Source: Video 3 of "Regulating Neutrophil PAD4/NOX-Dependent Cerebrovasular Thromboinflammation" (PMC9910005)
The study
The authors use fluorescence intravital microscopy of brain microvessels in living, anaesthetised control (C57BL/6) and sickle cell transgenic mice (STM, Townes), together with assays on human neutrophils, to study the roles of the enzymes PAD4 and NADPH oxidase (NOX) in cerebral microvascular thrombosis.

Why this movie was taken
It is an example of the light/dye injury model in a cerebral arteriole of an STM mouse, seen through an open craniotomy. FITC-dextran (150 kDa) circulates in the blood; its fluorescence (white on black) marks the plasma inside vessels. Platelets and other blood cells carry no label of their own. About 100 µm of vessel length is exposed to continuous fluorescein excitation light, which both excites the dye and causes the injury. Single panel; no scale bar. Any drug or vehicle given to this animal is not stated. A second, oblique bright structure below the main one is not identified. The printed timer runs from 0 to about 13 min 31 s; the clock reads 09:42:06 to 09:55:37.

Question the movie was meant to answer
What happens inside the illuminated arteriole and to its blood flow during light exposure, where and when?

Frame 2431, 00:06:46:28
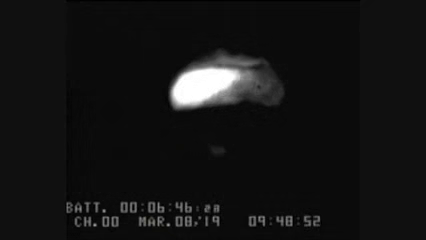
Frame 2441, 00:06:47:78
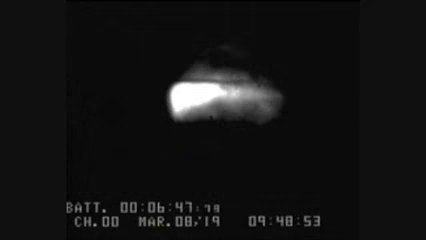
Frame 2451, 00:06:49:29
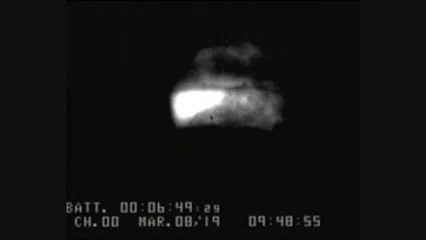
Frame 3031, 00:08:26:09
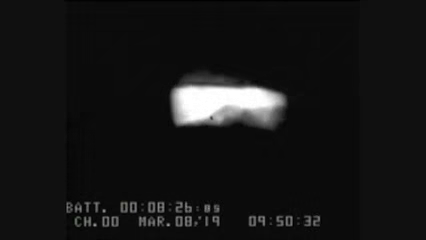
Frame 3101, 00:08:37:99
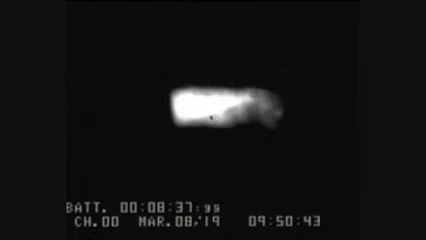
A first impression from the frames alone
Thrombus blocks and reopens the arteriole repeatedly instead of sealing it once. Seen: bright FITC-dextran plasma first stops mid-segment at about 6:30-6:41. It passes again near 7:05 and 8:16-8:29, stops by 8:32, returns slowly after 9:25, runs through most fully near 11:13-11:28, stops by 12:01, passes briefly near 12:31, then stops again. Inference: a weakly attached platelet-rich plug may build up, fail under the pressure head and reseed from residual deposit, a load-and-release cycle. Intermittent arteriolar spasm could also gate it. If flow really cycles, the tissue downstream would meet repeated ischaemia and reperfusion, with possible emboli, rather than one occlusion. Flow itself is not measured.

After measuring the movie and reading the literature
Brain arteriole clot clogs and reopens before sealing
In one light-injured brain arteriole of a sickle-cell mouse, dye in the far part of the vessel dims, returns twice and dims again, and for at least about 18 seconds blood probably really flowed again; one control arteriole shows a similar cycle, so this looks like ordinary unstable clotting.

Untested first: blood speed was not measured, platelets and wall are unlabelled, and true stasis cannot be judged because the upstream lumen is saturated.

What is seen, in one STM arteriole, is that the far lumen does not darken once and stay dark. It dims near 6:00, brightens at 8:15, dims by 8:45, brightens again from about 9:45 to a peak near 11:13, and dims by 11:57. Three of three threshold settings agree, and using only sharp frames keeps the first four transitions. Of the four reopenings proposed, two stand. Those at 7:05 and 12:31 last one or two samples and coincide with focus jumps.

Did blood really flow again? During free flow the upstream edge of the window is dim; it saturates at a stop. From 11:13.7 to 11:31.7 it dims for 13 samples in a row while the far end is bright, in ordinary focus. That supports real reflow in one of two reopenings. The 8:15 event begins without this sign, and elsewhere the edge follows focus more than flow. The field was moved at 6:47, before both reopenings.

During the second closure the mottled far material creeps downstream (26 steps forward, 8 back), so 'near-stop' is safer than 'blocked', though tissue drift is not excluded. In the last 40 s there is no detectable creep.

The likeliest cause is an unstable, leaky clot that is displaced or eroded and rebuilt. Emboli, a pressure trigger and a repeating cycle are inference: two unlike returns are not a cycle. Seepage without bulk flow is the main rival. Spasm inside the window fits poorly, because the inlet and middle dye outline hardly changes after 8:36.

Among the other movies, the control arteriole repeats the pattern clearly; the STM venule shows one weak reopening, at one of three settings and without the inlet sign; the control venule does not convincingly show it. Nothing is sickle-specific.

The paper defines cessation as a complete stop of at least 30 s. Fig. 5D places it at 12:48 in this recording, and Fig. 3D at 21:07 in the control, both after the reopenings. Neither figures nor supplement mention them.

The nearest paper opened reports spontaneous reopening of a photothrombus in the mouse middle cerebral artery; repeated platelet clot release is classical. What remains is a small new setting and a caution about single cessation times.

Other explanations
1. Seepage, or a moving boundary between plasma and packed cells, without bulk reflow (about 20% for the whole series; quite possible for 8:15 and 9:45-11:12). FOR: no inlet change at 8:15, gradual advance, saturation. AGAINST: 13 consecutive samples of inlet dimming with bright far lumen at 11:13-11:31.
2. Arteriolar spasm (about 7%). FOR: no wall marker; spasm outside the window cannot be seen. AGAINST: after 8:36 dye-outline width at x=190 and x=230 stays about 37-43 px through closing and reopening; far narrowing is loss of dye above threshold. This measures dye outline, not the outer wall.
3. Focus, stage movement or gain (about 8% for the two long returns; likely for 7:05 and 12:31). FOR: sharpness flickers, field moved at 6:47, inlet tracks focus rho=+0.62. AGAINST: far signal does not track focus (rho=0.03, p=0.6) and the first two closings and both reopenings survive in sharp frames only.
4. Bleaching of stagnant dye may darken the far end but cannot restore it. True stasis could not be tested: 64-99% of upstream pixels are saturated during stops.

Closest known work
Nearest, opened: PMC11277306, mouse distal middle cerebral artery photothrombus recanalises spontaneously (416.8 +/- 96.4 s) and thrombi move downstream. Same: light-made cerebral arterial clot that reopens. Differs: rose bengal, light stopped at occlusion, larger artery, one reopening. Left as new: reopening under continuing illumination in the FITC-dextran model, in 1 STM and 1 control arteriole.
PMC3096575 (opened): Folts dog coronary, platelet thrombi form periodically and embolise; flow probe, stenosis.
PMC5576334 (opened): mutant-platelet carotid thrombi detach repeatedly; rare in wild type.
PMC7697101 (opened): same light/dye model in STM, onset and cessation times; no reopening in the passages returned.
PMC9198651 (opened): laser thrombosis of cortical arterioles with flow velocity; no such cycle in the passages returned.
PMC10771506, PMC13375435: search abstracts only, not opened.

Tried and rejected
7:05 and 12:31 as reopenings: focus jumps of one or two samples. The inlet cue as proof for every reopening: holds, sustained, for 1 of 2, and tracks focus elsewhere; fails in the STM venule, r=+0.79. Sickle specificity: control arteriole shows it. Camera gain and repeated frames: excluded. Lumen width across 6:47: spoiled by the stage move and glow above the vessel. Texture drift as flow speed: 1.5 s sampling sees only slow motion and the upstream control is pinned by a speck. Stasis by bleaching: saturated.

